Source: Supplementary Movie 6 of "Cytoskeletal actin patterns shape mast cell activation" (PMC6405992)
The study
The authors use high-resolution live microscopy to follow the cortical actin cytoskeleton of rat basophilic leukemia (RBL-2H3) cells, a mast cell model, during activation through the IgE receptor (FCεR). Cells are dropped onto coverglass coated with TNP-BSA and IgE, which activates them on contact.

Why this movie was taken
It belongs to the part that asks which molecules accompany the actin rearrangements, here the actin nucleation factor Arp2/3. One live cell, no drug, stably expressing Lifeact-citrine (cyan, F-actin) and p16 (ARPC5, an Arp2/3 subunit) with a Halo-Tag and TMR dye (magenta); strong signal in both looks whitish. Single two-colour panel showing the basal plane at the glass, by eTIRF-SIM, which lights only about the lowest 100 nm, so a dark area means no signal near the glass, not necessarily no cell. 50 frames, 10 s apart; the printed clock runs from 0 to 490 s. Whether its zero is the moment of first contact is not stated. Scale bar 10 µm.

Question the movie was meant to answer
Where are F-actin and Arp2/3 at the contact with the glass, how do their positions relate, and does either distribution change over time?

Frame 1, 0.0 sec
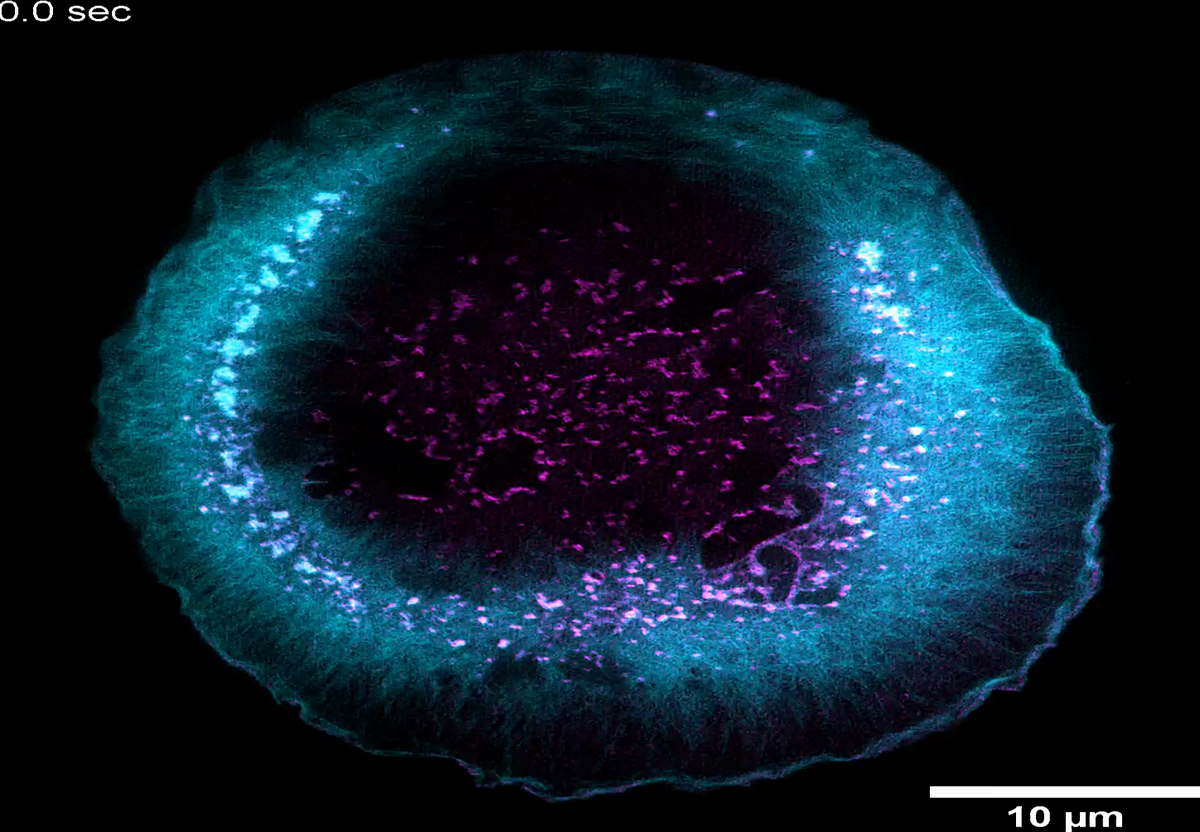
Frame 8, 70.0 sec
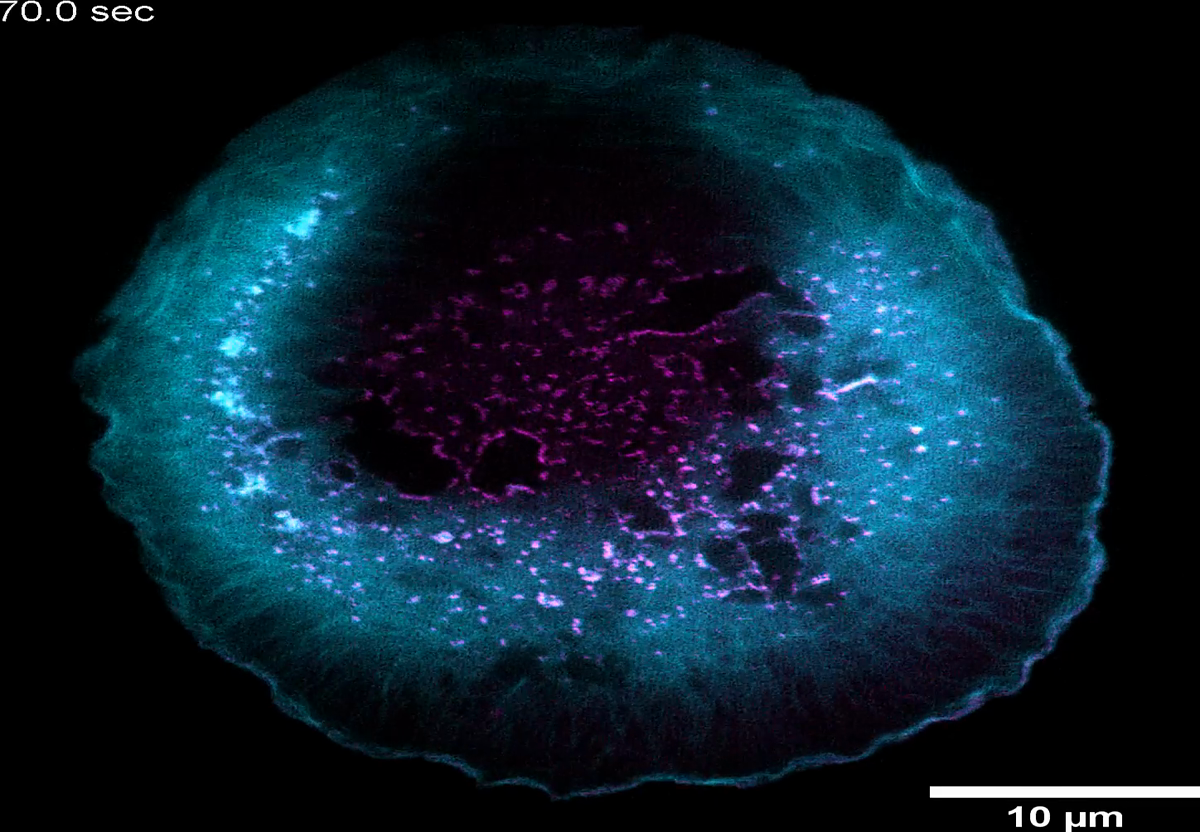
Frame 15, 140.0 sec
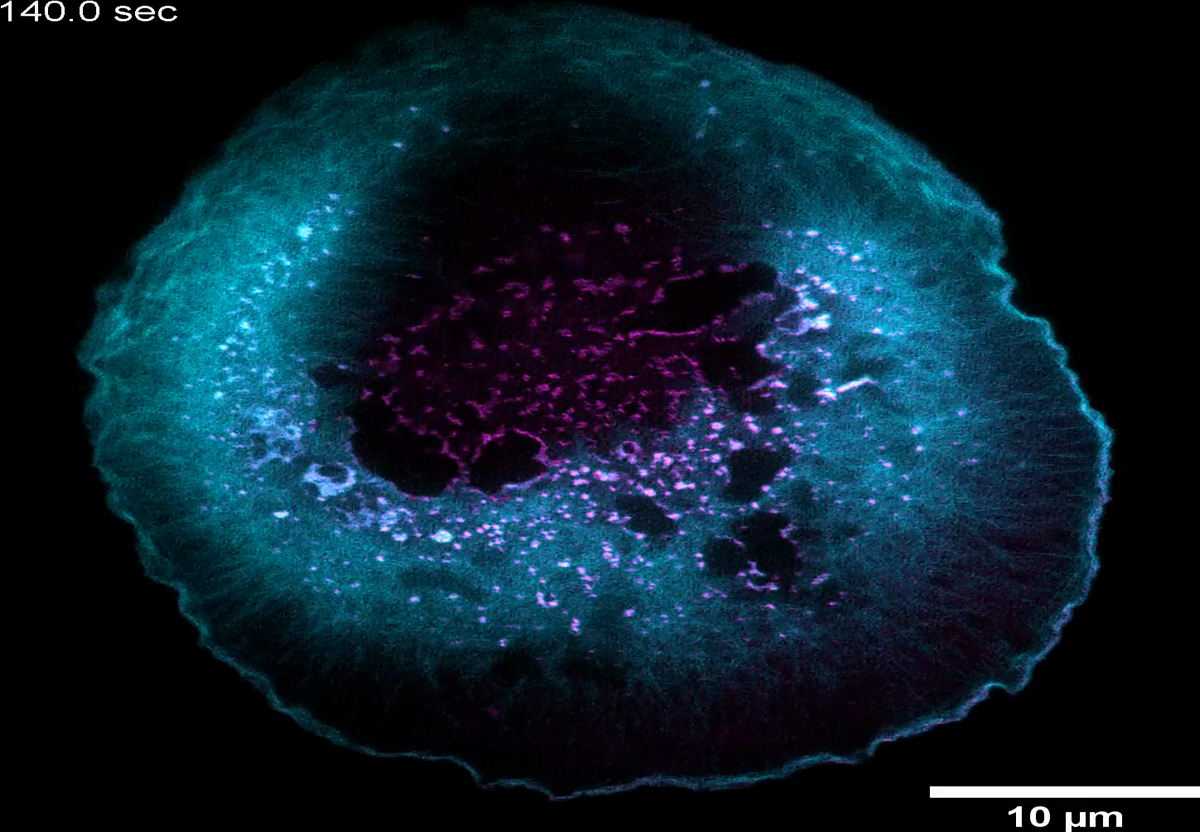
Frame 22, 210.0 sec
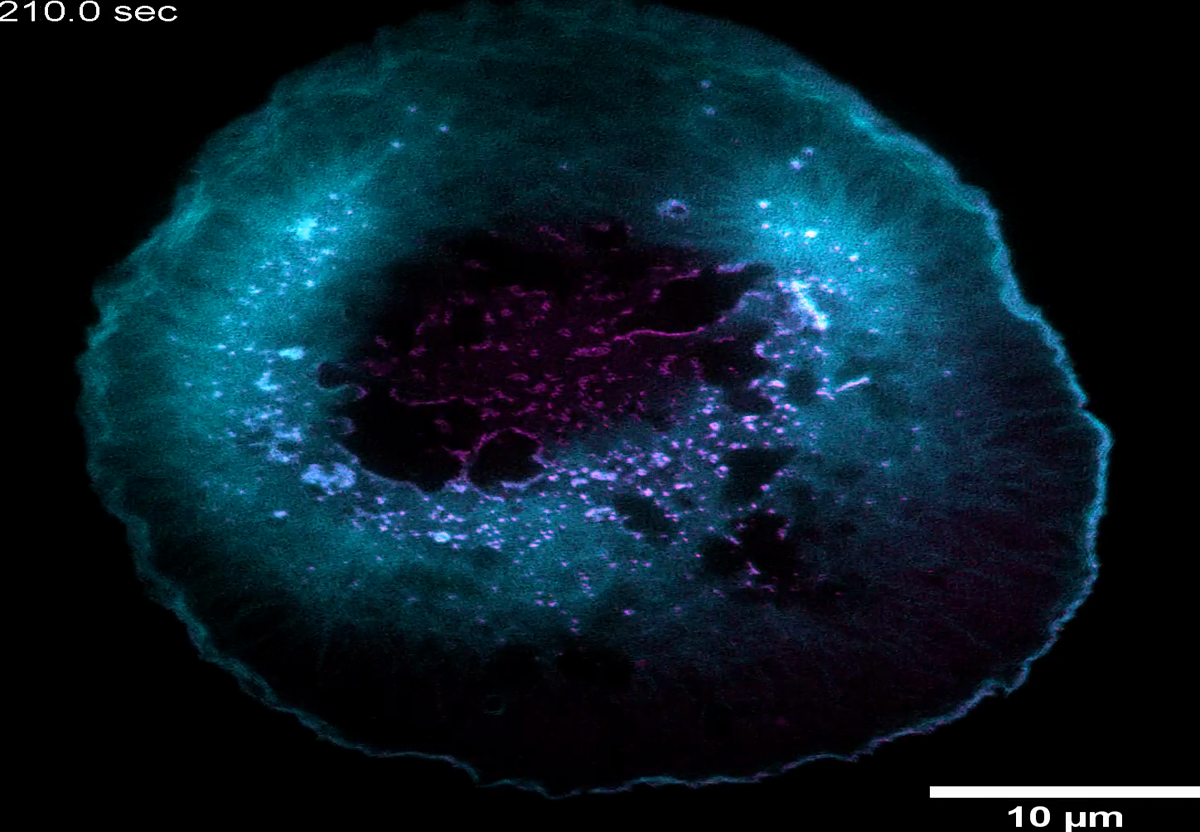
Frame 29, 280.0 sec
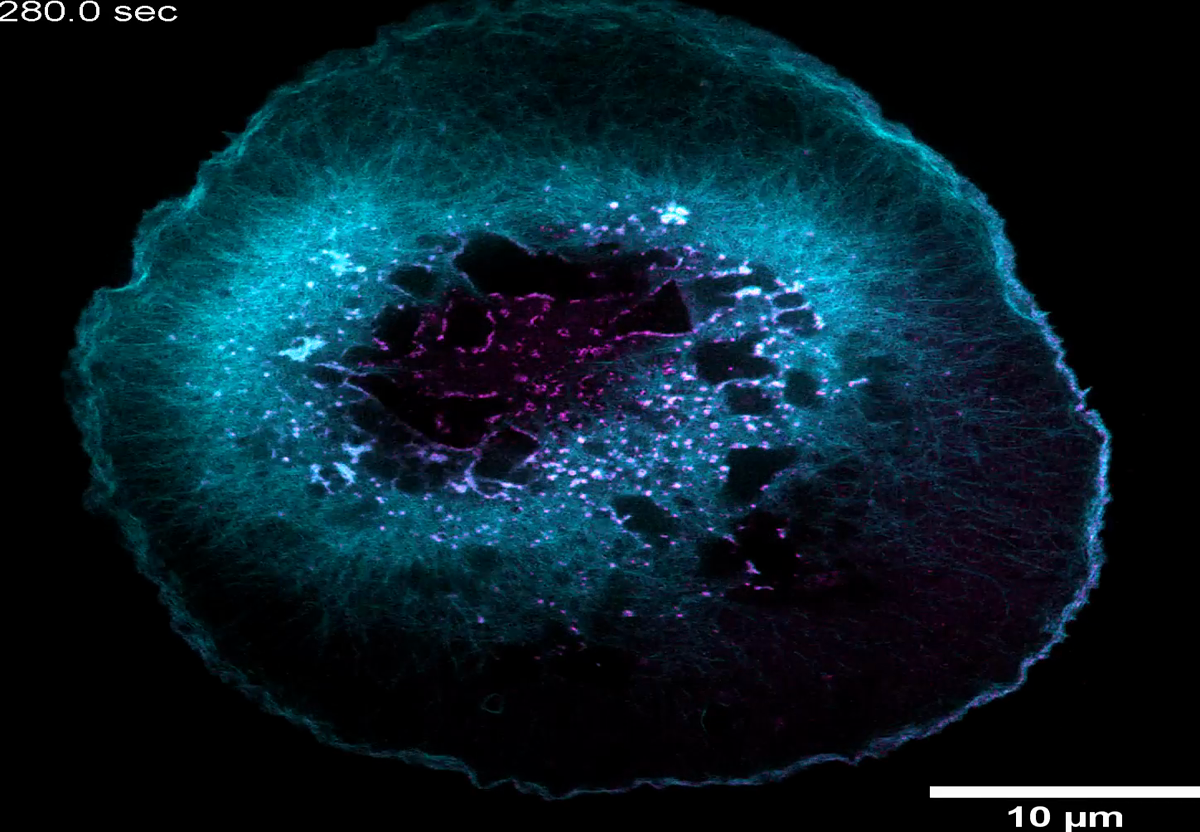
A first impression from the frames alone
The dense F-actin zone behaves like one slow inward band with an assembling front and a dissolving rear, ending in a bright centre. Seen: the Lifeact-dense zone starts as a broad peripheral ring. Its inner border advances while the outer ring empties, first at the lower right, then at the bottom and later on the left. The fronts meet at about 400 s and the centre is the densest region by 490 s. The p16 puncta zone shifts inward with it, although individual puncta and mesh texture stay put. Established: RBL cells can support travelling cortical actin waves under other conditions, usually with much faster cycles. Inference: this may be a slow, excitable-type wave of polymerisation and disassembly that closes on itself, rather than a contracting ring or a one-off recovery. The uneven timing around the ring and the final central brightening are not explained by the background.

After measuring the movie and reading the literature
Actin band closes inward without the mesh flowing
In one activated mast cell the dense actin ring closes on the centre by building at its inner edge and fading, unevenly, at its outer edge while individual actin spots stay put, which is the reassembly wave the source paper already describes.

What cannot be answered first: these movies cannot show whether the band is an excitable wave. No repeat, refractory period or upstream regulator is visible, and the cause of the rear loss is untested.

What is seen, in one cell: the dense actin zone advances on the centre in 8 of 8 sectors at 8.5-25 nm/s after correcting a sideways stretch of the movie. The hole is gone by 450 s, and the closure point then becomes very bright. Two fronts are not smooth: the lower left stops at 300 s and the top first retreats.

The band does not travel by carrying material. Over 3,000 tracked spots have a median radial speed within 0.4 nm/s of zero in both channels; the same tracker, given real later frames with an imposed 17 nm/s drift, returns about 16.5. Assembly ahead and loss behind is therefore the natural reading, though single-filament treadmilling is unresolved.

The rear is real but uneven. One outer patch loses 97% of its actin while the cell loses about a tenth. By half-maximum 6 of 8 rears recede, by fixed threshold only 3 of 8, and four first spread outward until 200 s. Membrane lift is unlikely at the lower right, where diffuse p16 persists, but untestable at the lower left. The p16 zone does not simply shift: central p16 spots are there from the first frame, before actin.

Other movies: Movie 1 repeats front and rear together in 5 of 8 sectors; Movie 9 shows a closing, fading ring with myosin II rising; Movie 12 shows partial advance only and Movie 3 is too short. That is 2 of 4.

The source already reports this. It describes wave-like reassembly closing the centre in 32 of 35 cells at 12 +/- 4 nm/s, prints a kymograph (17), a band passing through a zoom with sparse filaments behind it (39), this cell's start, end and p16 time projection (18, 36), and membrane controls in other cells (41). Myosin II following the front as actin falls is a correlative candidate for the rear. Waves with stationary loci in RBL cells, dissolving backs in Dictyostelium and closing bistable ruffles are also in print (28, 35, 29).

What remains new is small: sector-wise rear timing and the finding that spots stand still while the band moves. The front and rear being unlocked makes a recovery front plus separate decay at least as likely as an excitable pulse. The observation is right, the wave reading is the authors' own, and the excitable reading is unproven.

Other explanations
1. Contracting ring or bulk inward flow: 0.02. Against: 3,070 spot tracks, medians -0.1 and -0.4 nm/s, imposed 17 nm/s recovered. Not covered: diffuse mesh between spots beyond patch matching, and single-filament treadmilling.
2. Membrane leaving the TIRF field as cause of rear darkening: 0.05. Against: diffuse p16 stays in the emptied lower right (12-16 versus 0 outside). For, or untested: no diffuse p16 in the lower-left outer zone at any time (0-1), so lift cannot be excluded there. Supp Fig 4B shows membrane at the glass in other cells, not this one.
3. Bleaching or focus: 0.02. Against: 9-14% total loss; steady sharpness index, though a blur change is visible near 200-230 s.
4. Truly excitable pulse with coupled front and back, rather than a recovery front plus separate decay: 0.2. No second pulse within 490 s or after closure in Movie 1; unlocked rear speaks against; untested directly.

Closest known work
Nearest: PMC6405992 (source, opened): same process, cell type and this same cell; speed 12 versus about 17 nm/s here. Left as new: only sector-by-sector rear speeds and explicit stationary-spot tracking.
PMC11378572 (passages opened): recurrent RBL Arp2/3 and formin waves whose loci assemble and disassemble without moving, as here; differs in repeated fast cycles.
PMC2851664 (passages opened): Dictyostelium ventral waves, Arp2/3 throughout, coronin-marked dissolving back; other organism.
PMC5481797 (passages opened): dorsal ruffles as bistable fronts that reverse, contract and close without myosin; other cells, dorsal side.
PMC5316839, PMC4448150: abstracts only (HeLa patterns; T-cell actin depletion). PMC3557052 (RBL travelling to standing waves): could not be opened.

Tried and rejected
Patch matching at 60 s lag: control failed (-0.75 and -0.21 for an imposed -1.2 um/min), so not used; the 30 s control warped the same frame and was therefore too easy, so spot tracking with later real frames replaced it as main evidence. Gradient speeds in a check: not used, gaps filled with medians. Movie 12 hole area: segmentation jumped between 0 and 390,629 px, not used. Movie 9: median distance of bright pixels from their centroid 5.5 -> 4.3 um by 300 s, 1.1 um at 360 s, but their number falls 8,945 -> 882, so late values reflect spot loss as much as closure. Bleaching, focus and membrane lift: see rivals. A uniform rear wave around the whole cell: rejected.

